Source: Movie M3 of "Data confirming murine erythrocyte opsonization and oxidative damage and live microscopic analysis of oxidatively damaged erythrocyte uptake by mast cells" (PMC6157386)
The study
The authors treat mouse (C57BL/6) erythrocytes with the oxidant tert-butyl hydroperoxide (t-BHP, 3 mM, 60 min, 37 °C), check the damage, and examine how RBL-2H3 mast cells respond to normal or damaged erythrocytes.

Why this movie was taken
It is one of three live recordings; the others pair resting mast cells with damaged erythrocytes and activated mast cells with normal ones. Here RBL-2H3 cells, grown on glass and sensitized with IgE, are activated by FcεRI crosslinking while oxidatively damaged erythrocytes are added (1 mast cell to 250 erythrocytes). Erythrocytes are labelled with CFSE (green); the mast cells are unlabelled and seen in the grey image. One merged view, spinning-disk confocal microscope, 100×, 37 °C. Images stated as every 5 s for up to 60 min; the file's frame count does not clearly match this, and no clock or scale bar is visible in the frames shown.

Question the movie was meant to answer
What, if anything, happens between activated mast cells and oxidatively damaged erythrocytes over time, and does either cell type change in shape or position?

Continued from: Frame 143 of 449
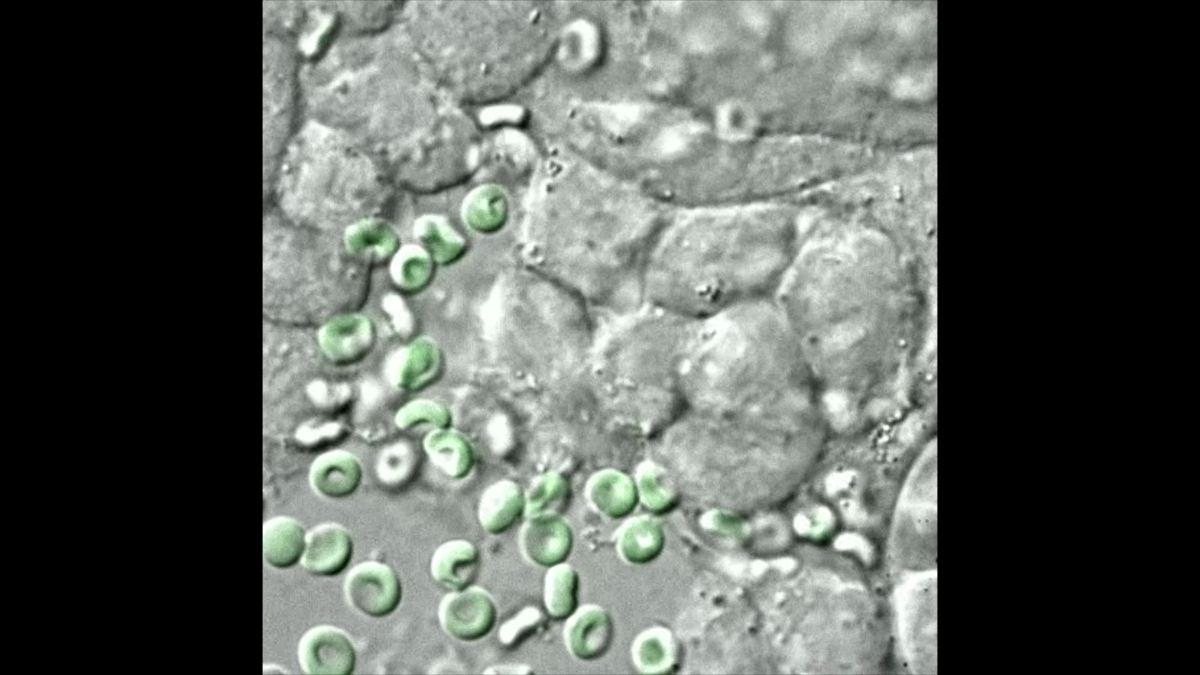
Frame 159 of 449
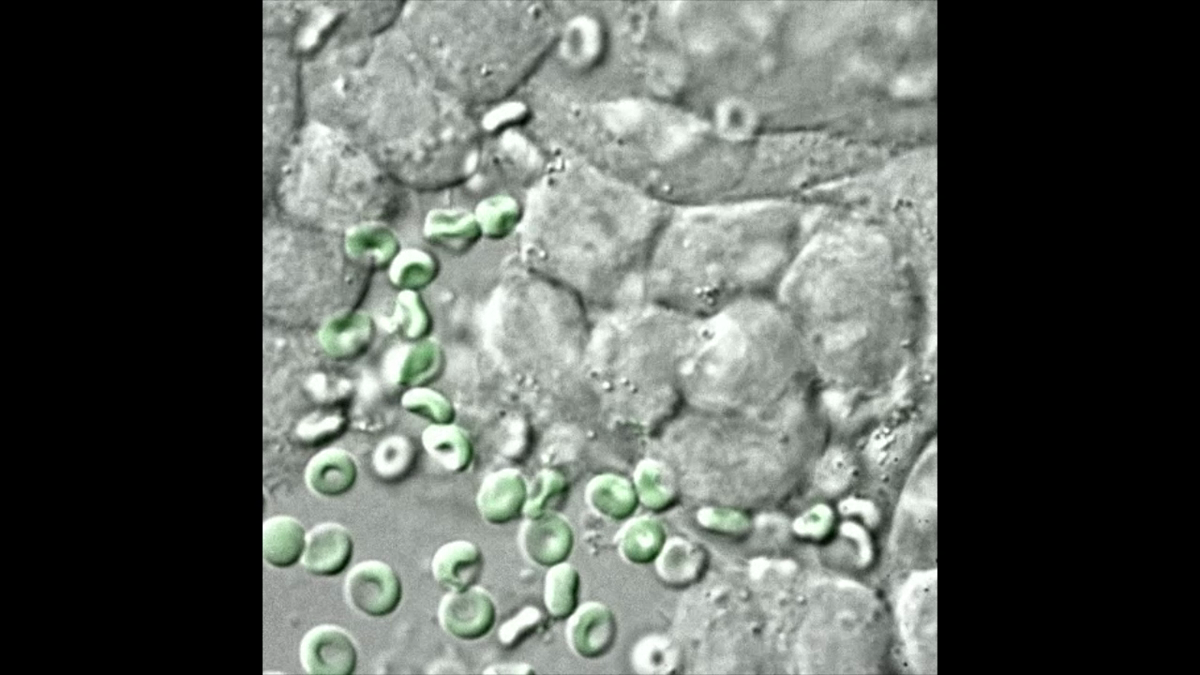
The lower mast cell now has a second erythrocyte engaged at its edge. A labelled disc resting against that cell's left margin loses essentially all its CFSE signal within about six frames, while still discs on glass barely fade. Small projections overlap its rim on the mast cell side as this happens, and it persists as a bright, dimpled ring. Lysis should dull the ring, so the mast cell margin has probably lifted or tilted it out of the confocal plane; this is not engulfment.

At the upper margin of the same mast cell, the blurred body at the left end of the dumbbell-shaped erythrocyte moves off midway through the interval and resolves into a ring with a trace of CFSE. The dumbbell stays behind unchanged, so these are two erythrocytes: one slips away, the other remains.

Beside the left group, the folded erythrocyte swings through a lobed view into a narrow, creased one. Its round neighbour abruptly looks smaller, then creased, as the two come into contact. Tilt explains much of this, but bending of oxidized membrane is possible. Below them, a pale cell steadily gains CFSE as it enters the plane.

The CFSE-positive patch persists on the cluster; no engulfment is visible.

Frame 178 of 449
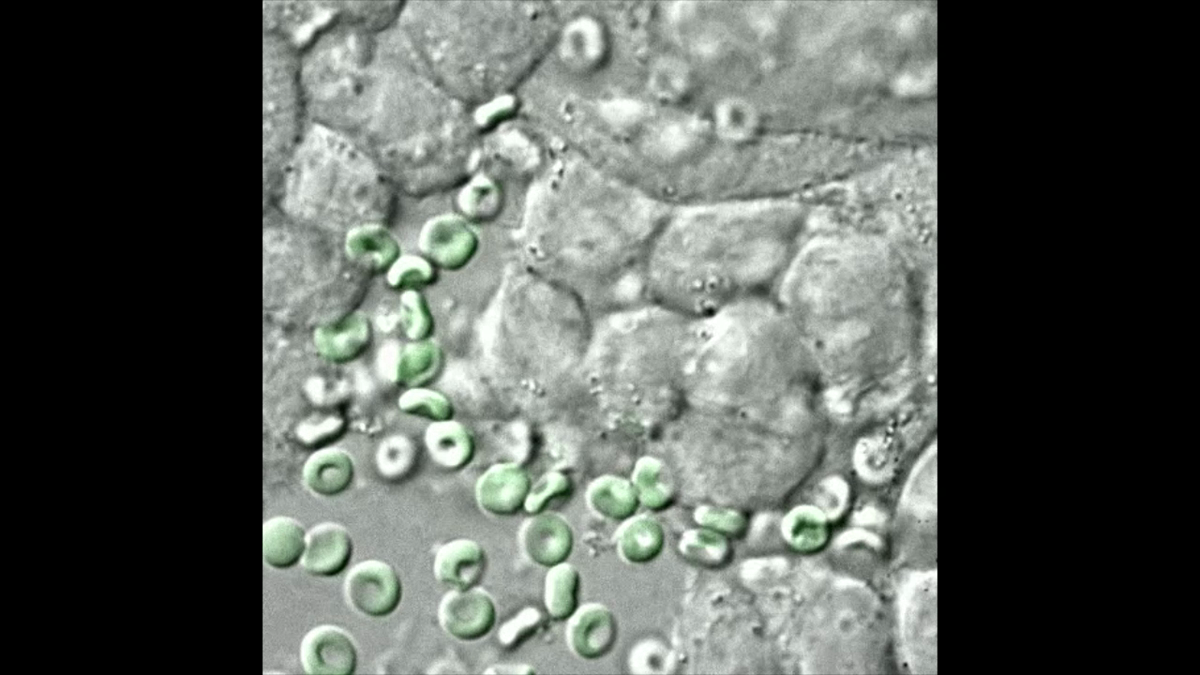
The erythrocytes keep tumbling and sliding beside anchored mast cells, and their shape changes look largely reversible. Beside the left group, the creased erythrocyte opens early into a broad dimpled disc, so its fold was tilt or elastic bending, not permanent collapse. Its small neighbour separates and drifts between the mast cells, becoming a paler ring, so their contact was not firm adhesion.

In the lower gap, a lobed erythrocyte steadily opens into a CFSE-bright cup. The pale ring near the lower mast cell gains patchy CFSE, tilts through a puckered view, then abuts the flattened labelled cell, which argues against lysis or capture.

At the cluster's right flank, a blurred body sharpens and turns into a pale ring. Nearby, a bright patch among the granular particles likewise becomes a ring, so some of the brightness I ascribed to focus there was probably an erythrocyte turning.

The mast cells change little beyond small margin shifts. The CFSE-positive patch persists, and no engulfment is visible.

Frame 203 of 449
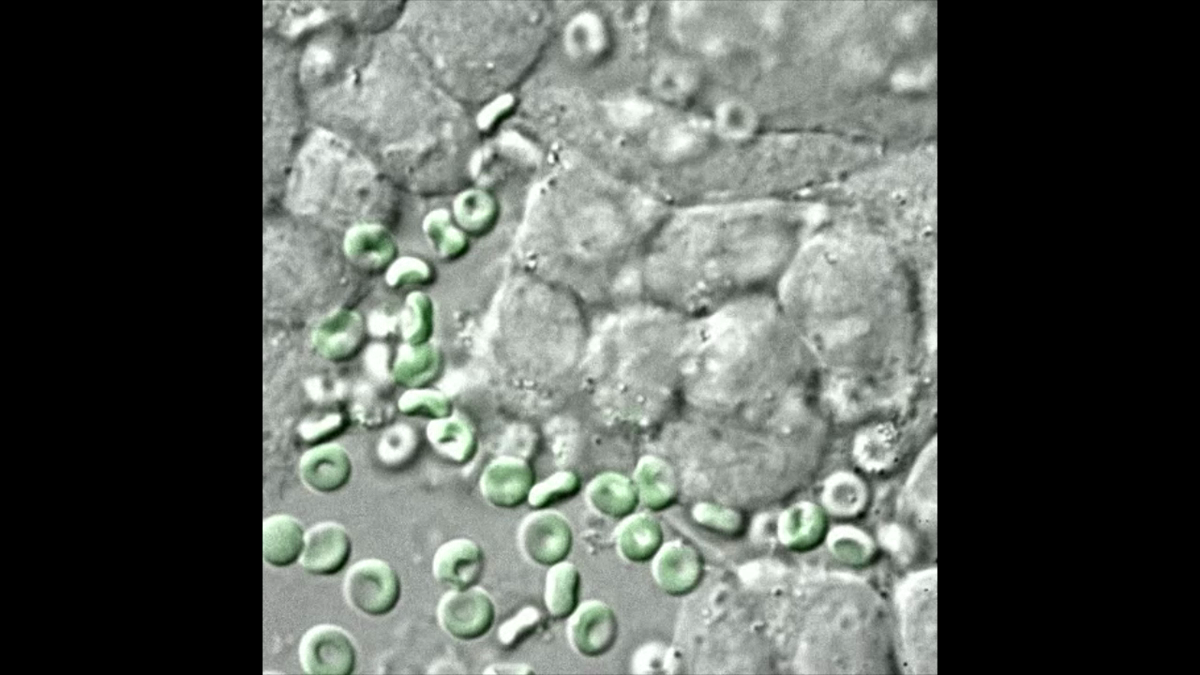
The damaged erythrocytes keep making brief contacts that break again, which argues against firm capture by the activated mast cells. Below the cluster, the patchy erythrocyte lying against its flattened neighbour opens into a ring, then drifts clear and ends as a CFSE-bright disc, confirming that it never lysed. Late on it carries a tiny nub, and fine strands cross the gap beside it. The strands are probably thin mast cell processes, but whether they tether the erythrocyte is unclear. To their right, a pale crescent turns into a ring and gains CFSE late.

Beside the left group, the broad disc narrows progressively into a smaller two-lobed form while a pale ring next to it gains CFSE and comes into contact with it. Tilting or bending of the oxidized membrane would both fit.

The mast cells stay anchored. The bright folds on the cluster's right side become rougher, consistent with ruffling, and a rounded bright body appears on the upper left group, perhaps a bleb or a settled erythrocyte. The CFSE-positive patch persists; no engulfment is visible.

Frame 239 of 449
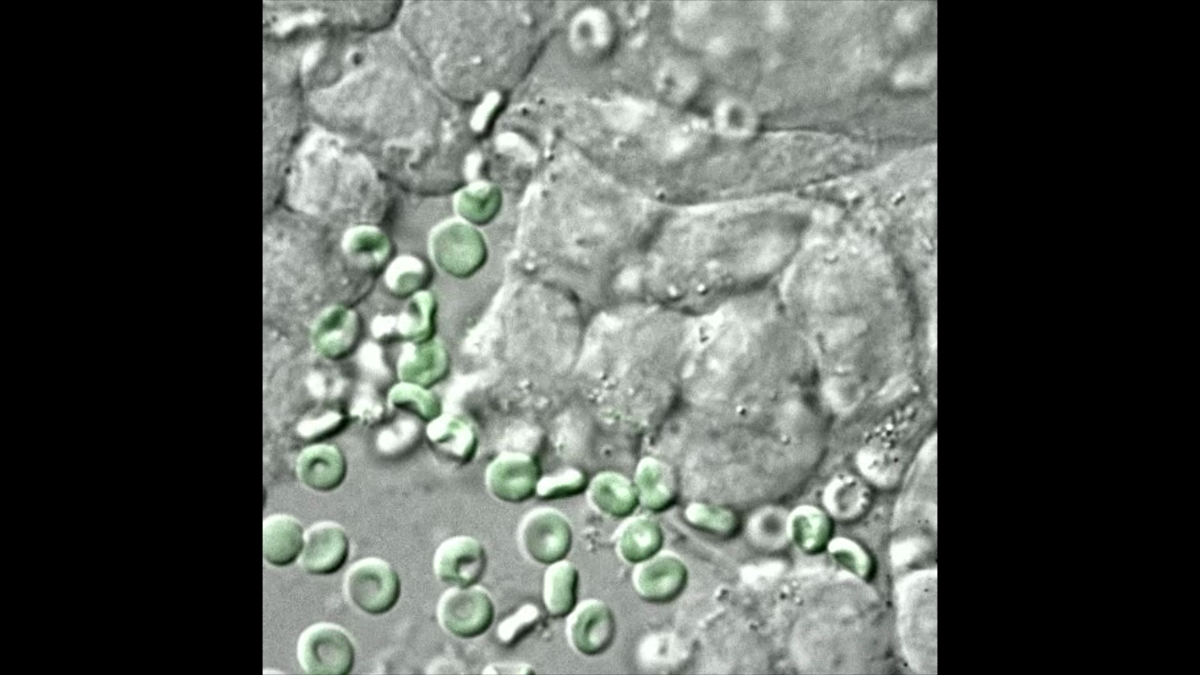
The damaged erythrocytes still tumble past anchored mast cells, and one suggests that even marked crumpling can reverse. Beside the left group, the two-lobed erythrocyte loses CFSE signal, then an angular, labelled cell, probably the same one, appears just below. It stays creased for a while, then abruptly becomes a broad, smooth disc with no clear dimple. Elastic unfolding, reorientation, slight swelling or replacement by another cell are all possible; its retained dye argues against gross lysis.

Below the cluster, the disc that carried a nub tilts and shifts toward its neighbour while the strands stay put, weakening the tether idea. To the right, a cup turns into a crescent. Farther up, the speckled body separates into a smooth, pale erythrocyte and dark granules above it, so its roughness was probably overlap.

The leftmost cluster mast cell's margin becomes a pointed, ruffled fringe facing the erythrocytes, fitting local actin protrusion, but it captures none. The right-flank folds smooth into a rounded bulge, again suggesting reversible remodelling. The CFSE-positive patch persists; no engulfment is visible.

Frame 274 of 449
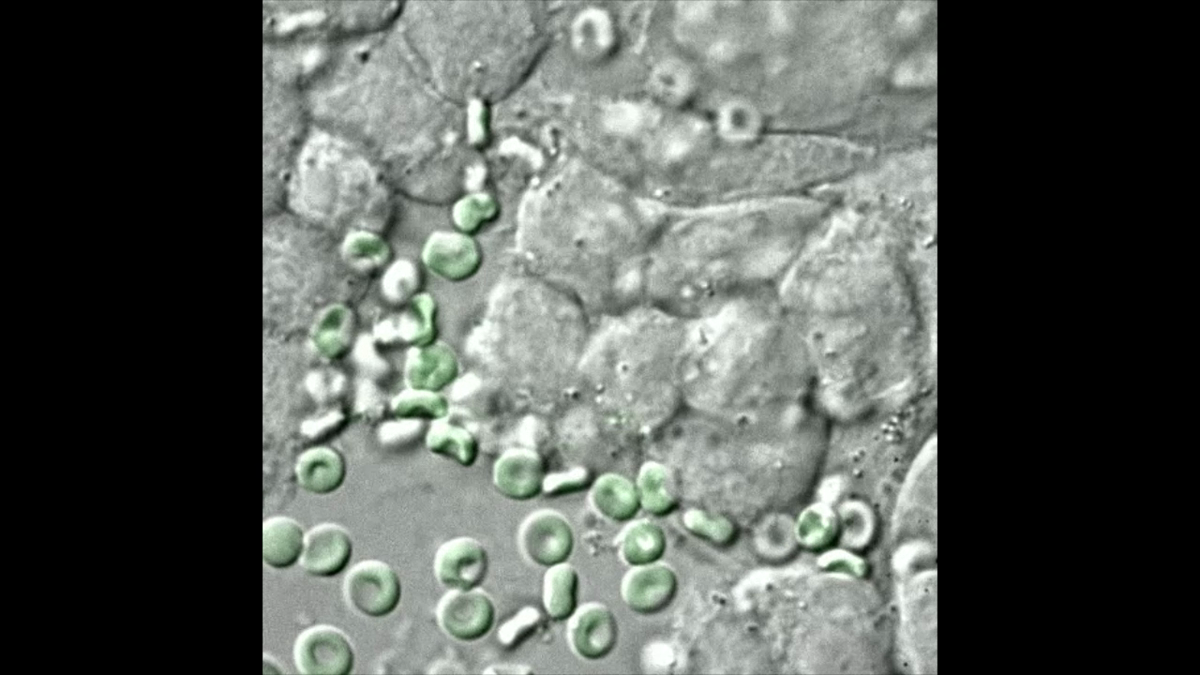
The two erythrocytes held at the lower mast cell lose their recognizable outlines. At its upper margin, the unlabelled, two-lobed body gives way to a continuous bright arc that curves into the mast cell's edge. At its left margin, the ring loses its dimple and becomes a smooth, bright dome pressed against the cell. A ruffle may be covering or lifting both, but tilt and defocus could look the same, and with no CFSE in this plane uptake cannot be claimed.

Elsewhere the damaged erythrocytes still push past one another without being held. In the gap right of the lower cluster cell, a pale ring tips into a crescent and slides against a CFSE-labelled cup. The cup overlaps the pale ring beside it and looks broad and creased, then becomes compact again as that ring reappears; crowding and overlap fit better than lysis. The speckled erythrocyte above slides down and turns into a ring, leaving the dark granules behind, so these belong to the mast cell or its surface, as suspected.

Beside the left group, the smooth disc creases, turns angular and then broadens again, strengthening the case for reversible bending, though tumbling contributes.

The leftmost cluster mast cell broadens with a rough fringe. The CFSE-positive patch persists as specks on the cluster.

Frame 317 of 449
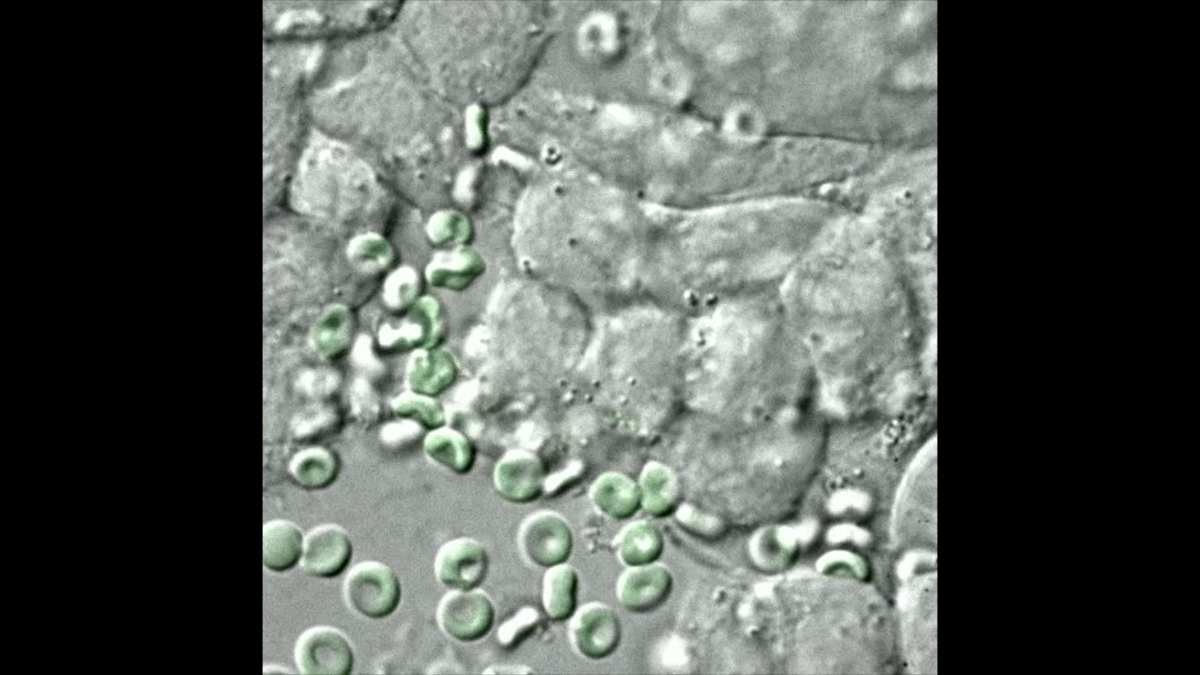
The erythrocytes in the gap right of the cluster's lower mast cell keep rearranging without being captured. The CFSE-labelled cup there loses its signal over the first half of the interval but remains a whole, bright-edged cell, so tilting or rising out of the confocal plane fits better than lysis. Its pale neighbour tips from ring to crescent, and late in the interval two pale, edge-on cells line up above the labelled crescent. This resembles loose rouleau-like stacking, though crowding could produce it. The ring to their left slowly gains CFSE on one side, probably as it tilts into the plane, while the flattened cell at the mast cell margin loses most of its signal.

Beside the left group, the smooth disc creases, recovers and creases again, which supports reversible bending or tumbling. The leftmost cluster mast cell regains a crisp, rounded border, consistent with cortical remodelling. Particles across the cluster darken or sharpen together, which suggests a focus shift rather than degranulation. The CFSE-positive specks persist; no engulfment is visible.

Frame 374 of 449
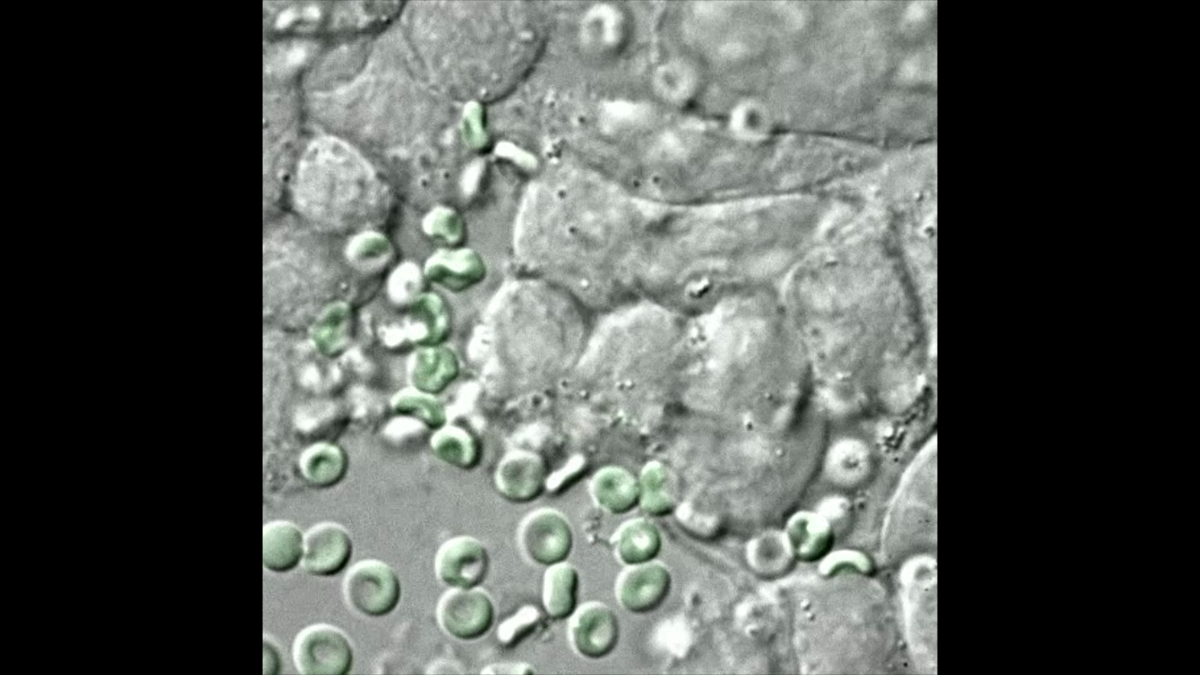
The damaged erythrocytes in the gap beside the cluster's lower mast cell continue to be jostled without capture. The loose stack I compared to a rouleau breaks up early; its pale members realign along the mast cell's flank, alternating between crescent and ring views, so they were not firmly stuck together. Late on, one of them gains strong CFSE and stays bright as it enters the plane, while the ring beside it is left pale. The one-sided CFSE I assigned to that ring may therefore have belonged to this overlapping neighbour.

The labelled crescent barely shifts against the lower right mast cell, so it may be wedged or adherent, but it is not enclosed. Erythrocytes on the bare glass also hardly move, so staying put is no proof of mast cell binding.

Beside the left group, the erythrocyte that used to fold and reopen now stays creased throughout, so its bending is no longer clearly reversible. Just inside the lower mast cell's upper edge, the bright arc is replaced by a rounded, bumpy, unlabelled patch about the size of an erythrocyte. It may be a covered erythrocyte, a ruffle or internal texture.

The left group's squarish mast cell becomes rounder and more sharply outlined, probably through cortical tension, with some focus contribution. The CFSE-positive specks on the cluster persist; no engulfment can be demonstrated.

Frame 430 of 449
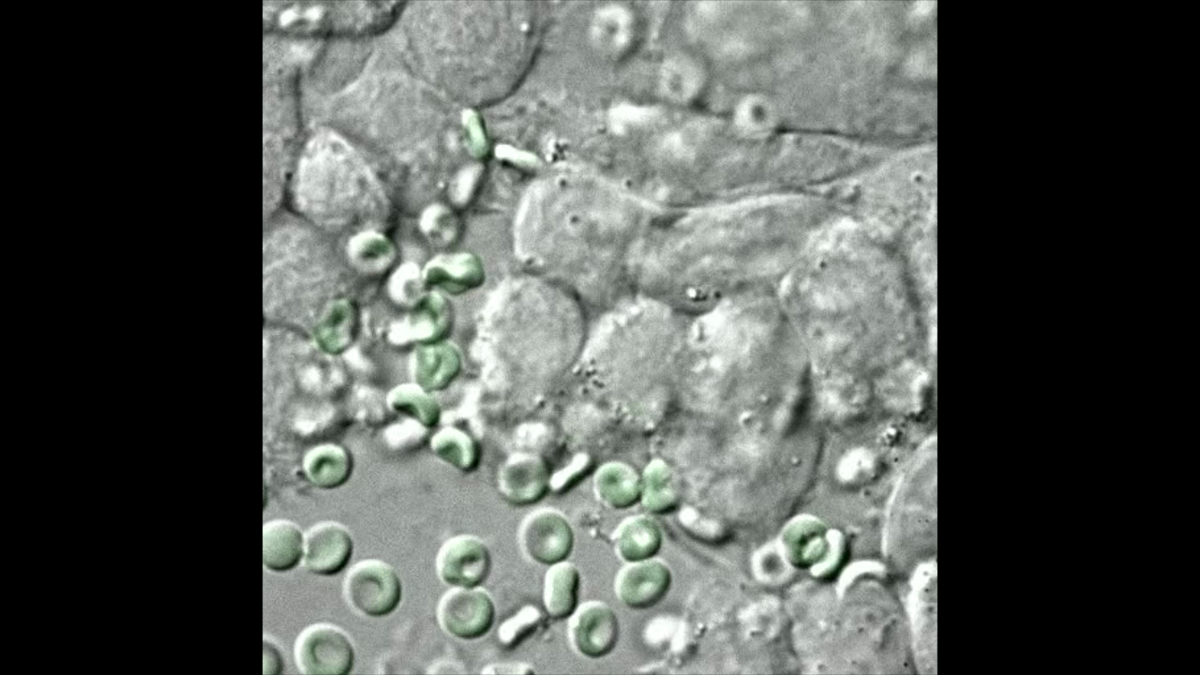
The damaged erythrocytes beside the cluster's lower mast cell are still loosely held and keep exchanging places. A pale crescent breaks away from the labelled cell early, then slides back behind it. Around mid-interval the pair looks like one unlabelled cup, before a CFSE-bright disc returns with a pale crescent overlapping it. Overlap and movement through the confocal plane explain this better than lysis. The ring to their left puckers, then reopens, again fitting tilt or elastic bending.

The crescent against the lower right mast cell steadily loses CFSE but keeps its outline as an arch. The mast cell's rounded edge becomes clearer beneath it, so a small bulge may be lifting or tilting the erythrocyte out of the plane; dye loss cannot be excluded, but it is not enclosed.

Beside the left group, a small labelled erythrocyte becomes a pale ring early, probably leaving the plane. The squarish mast cell there turns angular again, so its rounding was reversible, and the leftmost cluster cell's border roughens, fitting continued cortical remodelling. No engulfment is visible.

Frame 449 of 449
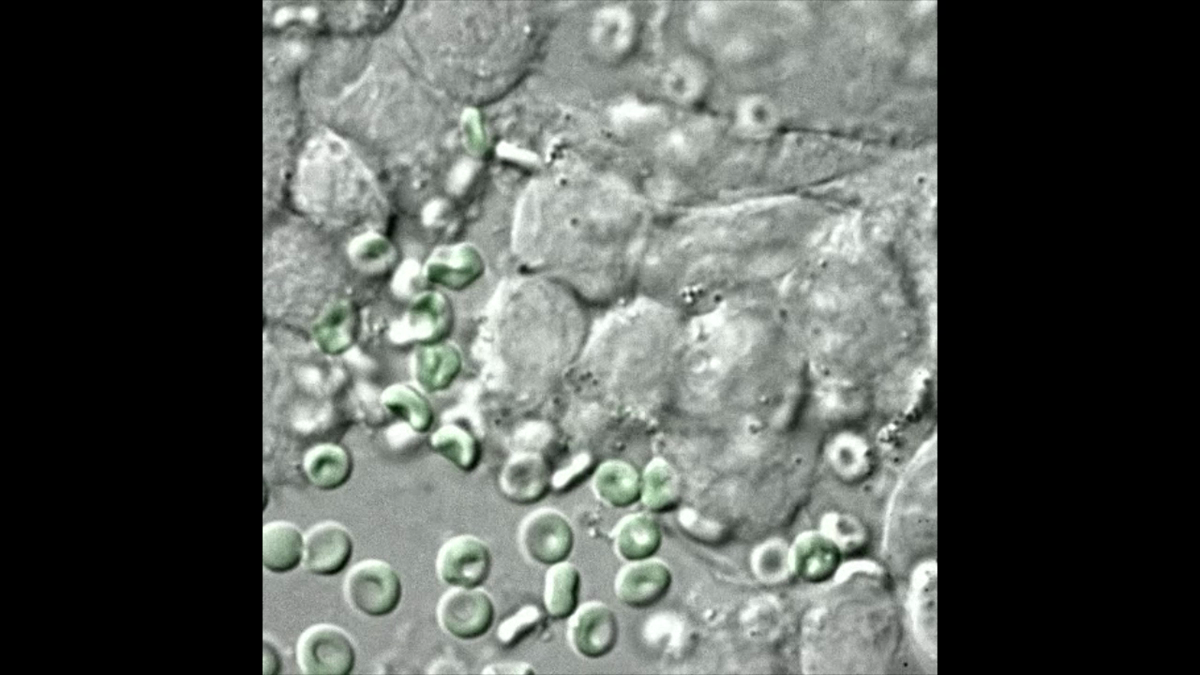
The damaged erythrocytes are still exchanging partners loosely as the recording ends, rather than being captured. Beside the cluster's lower mast cell, the pale crescent opens into a ring as it slides around the CFSE-labelled disc. It turns cup-like, separates briefly as a crescent, then touches the disc again as a ring. Such a quick, reversible contact argues against firm adhesion. Farther up, the blurred pale erythrocyte turns early into a stable ring, probably face-on.

The arch against the lower right mast cell stays pale and flattens slightly as that cell's rounded outline sharpens. This fits lifting by a rounding cell, though focus contributes; the arch remains outside. Beside the left group, a small ring loses its dimple, and the folded erythrocyte broadens into an angular form, through tilt or bending.

Two contacts outlast the rest. The erythrocytes at the cluster's lower margin are still in place, one with a pointed top toward the mast cells. The lower mast cell still carries a bright body at its left edge and a rounded patch inside its upper edge, both unlabelled and unresolved.

Across the movie, the mast cells remodel their margins but stay anchored, and no whole-cell engulfment is demonstrated. Erythrocytes lying still on glass end with about a quarter of their starting CFSE brightness, so a missing signal late on is weak evidence about uptake. Degranulation and events outside this plane remain unresolved.

